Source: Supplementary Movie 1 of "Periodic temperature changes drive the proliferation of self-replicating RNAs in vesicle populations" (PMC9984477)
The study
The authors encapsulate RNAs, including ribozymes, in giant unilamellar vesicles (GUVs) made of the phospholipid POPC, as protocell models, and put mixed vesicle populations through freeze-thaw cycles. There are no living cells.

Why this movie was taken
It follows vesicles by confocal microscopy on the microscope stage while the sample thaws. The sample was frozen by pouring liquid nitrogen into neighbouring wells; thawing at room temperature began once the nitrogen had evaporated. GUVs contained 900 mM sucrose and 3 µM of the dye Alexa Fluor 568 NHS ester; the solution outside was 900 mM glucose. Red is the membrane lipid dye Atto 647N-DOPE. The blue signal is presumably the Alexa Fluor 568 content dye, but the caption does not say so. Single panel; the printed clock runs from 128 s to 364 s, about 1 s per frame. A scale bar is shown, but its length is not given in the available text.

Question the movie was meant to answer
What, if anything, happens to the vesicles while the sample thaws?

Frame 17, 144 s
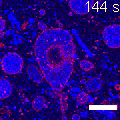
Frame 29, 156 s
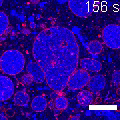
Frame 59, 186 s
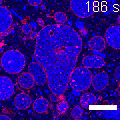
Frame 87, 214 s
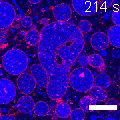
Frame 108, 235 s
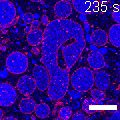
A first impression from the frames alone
One dye-poor dent may advance through the vesicle's depth and cut it into lobes. In frames 14-27 a membrane-lined, dye-poor core widens and opens through the flank, giving a C-shaped section. Later dye-poor cores (frames 34-54, 61-68, 75-88) lie in the same part of the vesicle and become one bent cleft by frames 95-123. The lobes around it then separate. The notes treat the early pockets mainly as focus effects. My inference is that the vesicle was already cup-shaped at another level by frame 27, and that the same infold deepened until only narrow bridges remained. Division would then come from a spreading infold rather than from pinching a dumbbell from outside. An early core occupied by leftover ice is a weaker alternative, since the cleft enlarges late in the thaw. A single plane cannot show continuity in depth.

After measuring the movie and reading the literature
Two hollows may meet and split a vesicle
As a frozen sample thawed, one large lipid vesicle (the only case seen) seems to have been cut up by two hollows that began at different depths and later shared the same level, not by one dent travelling through it, but the movie shows only one slice at a time and cannot prove that the hollows joined.

What is untested comes first. There is no stack, no dye in the medium and no second example, so whether the hollows joined, whether a hole pierced the vesicle, and what drove it all remain open. This concerns one vesicle.

A large slack vesicle breaks into several during thaw. The first reader proposed that one dent advanced through its depth. The dye-poor pockets, the C-shaped section and the bent cleft are real, but the plane is not fixed. The field decorrelates at frames 27-30, 71-72 and 110-114, and four of four round neighbours shrink and regrow together at those times. Frames 28 and 29 match frames 18-24 and 6-10 in the surroundings alone. The shifts act as rough depth scans.

The first scan speaks against one infold. Within three seconds the view passes from the open dent (27), through its narrowing end (28) and a nearly unbroken plane of dye (29), to a different oblique slot (30). In frames 8-11 two separate ends lie about 6.5 um apart. That these are closed tips of hollows from opposite sides is inference.

Later the hollows share a level. With the neighbour at one size (24 px), a central pocket is present in 0 of 6 early frames, 2 of 2 in frames 30-54, 2 of 4 in 55-71, 3 of 3 in 72-92 and 8 of 8 in 93-123. The cleft is there in 5 of 5 frames of the last focus excursion, and the lobes then part. A dark spot links the two pockets in frames 55-71, 15 of 17 frames beyond every null position.

Several measurements cut the other way. Growth is not steady: at matched size the early dent's level falls from 126.5 to 62.5 px before reaching 145, and the slot's level falls from 111 to 43.5 px. The linking spot covers only about 1.2 um of inferred depth, so blur could hide a thin wall. The slot's mouth is never seen, and it could be a sealed pocket. The large vesicle may move vertically against its neighbours.

So the cut does not look like a simple outside pinch, as the reader said, but one advancing dent is probably wrong. Two early hollows are likely (70%), joining is even odds, a true ring about 20%.

The other two movies cannot test this. The paper reports osmotic fragmentation and prints four stills that skip 129-250 s. The nearest paper opened, PMC10859933, shows infolds in deflated POPC vesicles that pinch inward without cutting the mother. What is left as new is the path of one cut.

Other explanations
1. First reader's single infold advancing through the depth: about 12%. For: the late cleft is in all sampled levels. Against: slot B lies beyond a near-full plane within 3 s; two separate ends in frames 8-11; A's level shrank between frames 28 and 70.
2. B is a sealed pocket of medium or nested vesicle that A pressed on or merged with: about 20%. For: no mouth seen; other small hollow inclusions lie in the same vesicle. Against: no dividing membrane resolved in the cleft at 95-123. Not excluded.
3. A fixed folded shape with tilt or vertical drift plus focus change, no real deepening: about 10%. For: shrinkage at matched size shows that the vesicle moves or relaxes relative to its neighbours. Against: 0 of 6 to 8 of 8 frames at matched size, and the lobes part.
4. Ice in the early core: under 5%; membrane-lined, but no reflection or polarised image, so untested.
5. Compression: causes blocky blue patches at 26-28 and 70-71, but not the pockets, which persist over many frames.

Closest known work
Nearest opened: PMC10859933: hypertonic deflation of settled POPC GUVs, sucrose inside and glucose outside, gives many spherical infolds about 2 um in radius, some pinching into the lumen. Same lipid and arrangement; differs in that daughters form inside and the mother is not cut up.
PMC9984477 (source, keyword passages): the same event, called fragmentation; no path of the cut.
PMC8785185 (opened): osmotic invagination and internal daughters in DOPC GUVs.
PMC12550850 (opened): free deflated vesicles become cups; no division in the passages read.
PMC5007325 (opened): polymersome sphere-disc-cup path.
PMC13639342 (opened): freeze-thaw fusion of GUVs; nothing on infolds in the passages found.
PMC8252472 (search abstract only): osmotic division of phase-separated GUVs.
Left as new: only the path of the cut in one vesicle (two hollows at different depths that come to share a level). Ring-shaped vesicles are known to me from memory; my searches did not retrieve them.

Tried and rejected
Hole-area curve without depth matching: unreliable where the dent is open. Blob segmentation of the left neighbour: merged with others, replaced by a circle fit. Circle fit of the right neighbour: noisy; replaced by bright-area measures of four neighbours, which agree within each focus shift but only r 0.47-0.81 over the whole series because vesicles drift sideways and some are cut by the frame. Dark-fraction threshold in a check: misses dent A because the reference drops; not used. Small ring of frames 1-9 as an early through-channel: rejected, it fades into a red patch by frame 11 and is at chance level in frames 11-12 and 26-28. Steady deepening of one or both hollows: rejected, pocket area at matched size falls before it rises. In-plane closure 26 of 26 used only as weak support, since one threshold cannot separate abutting membranes from a bridge.

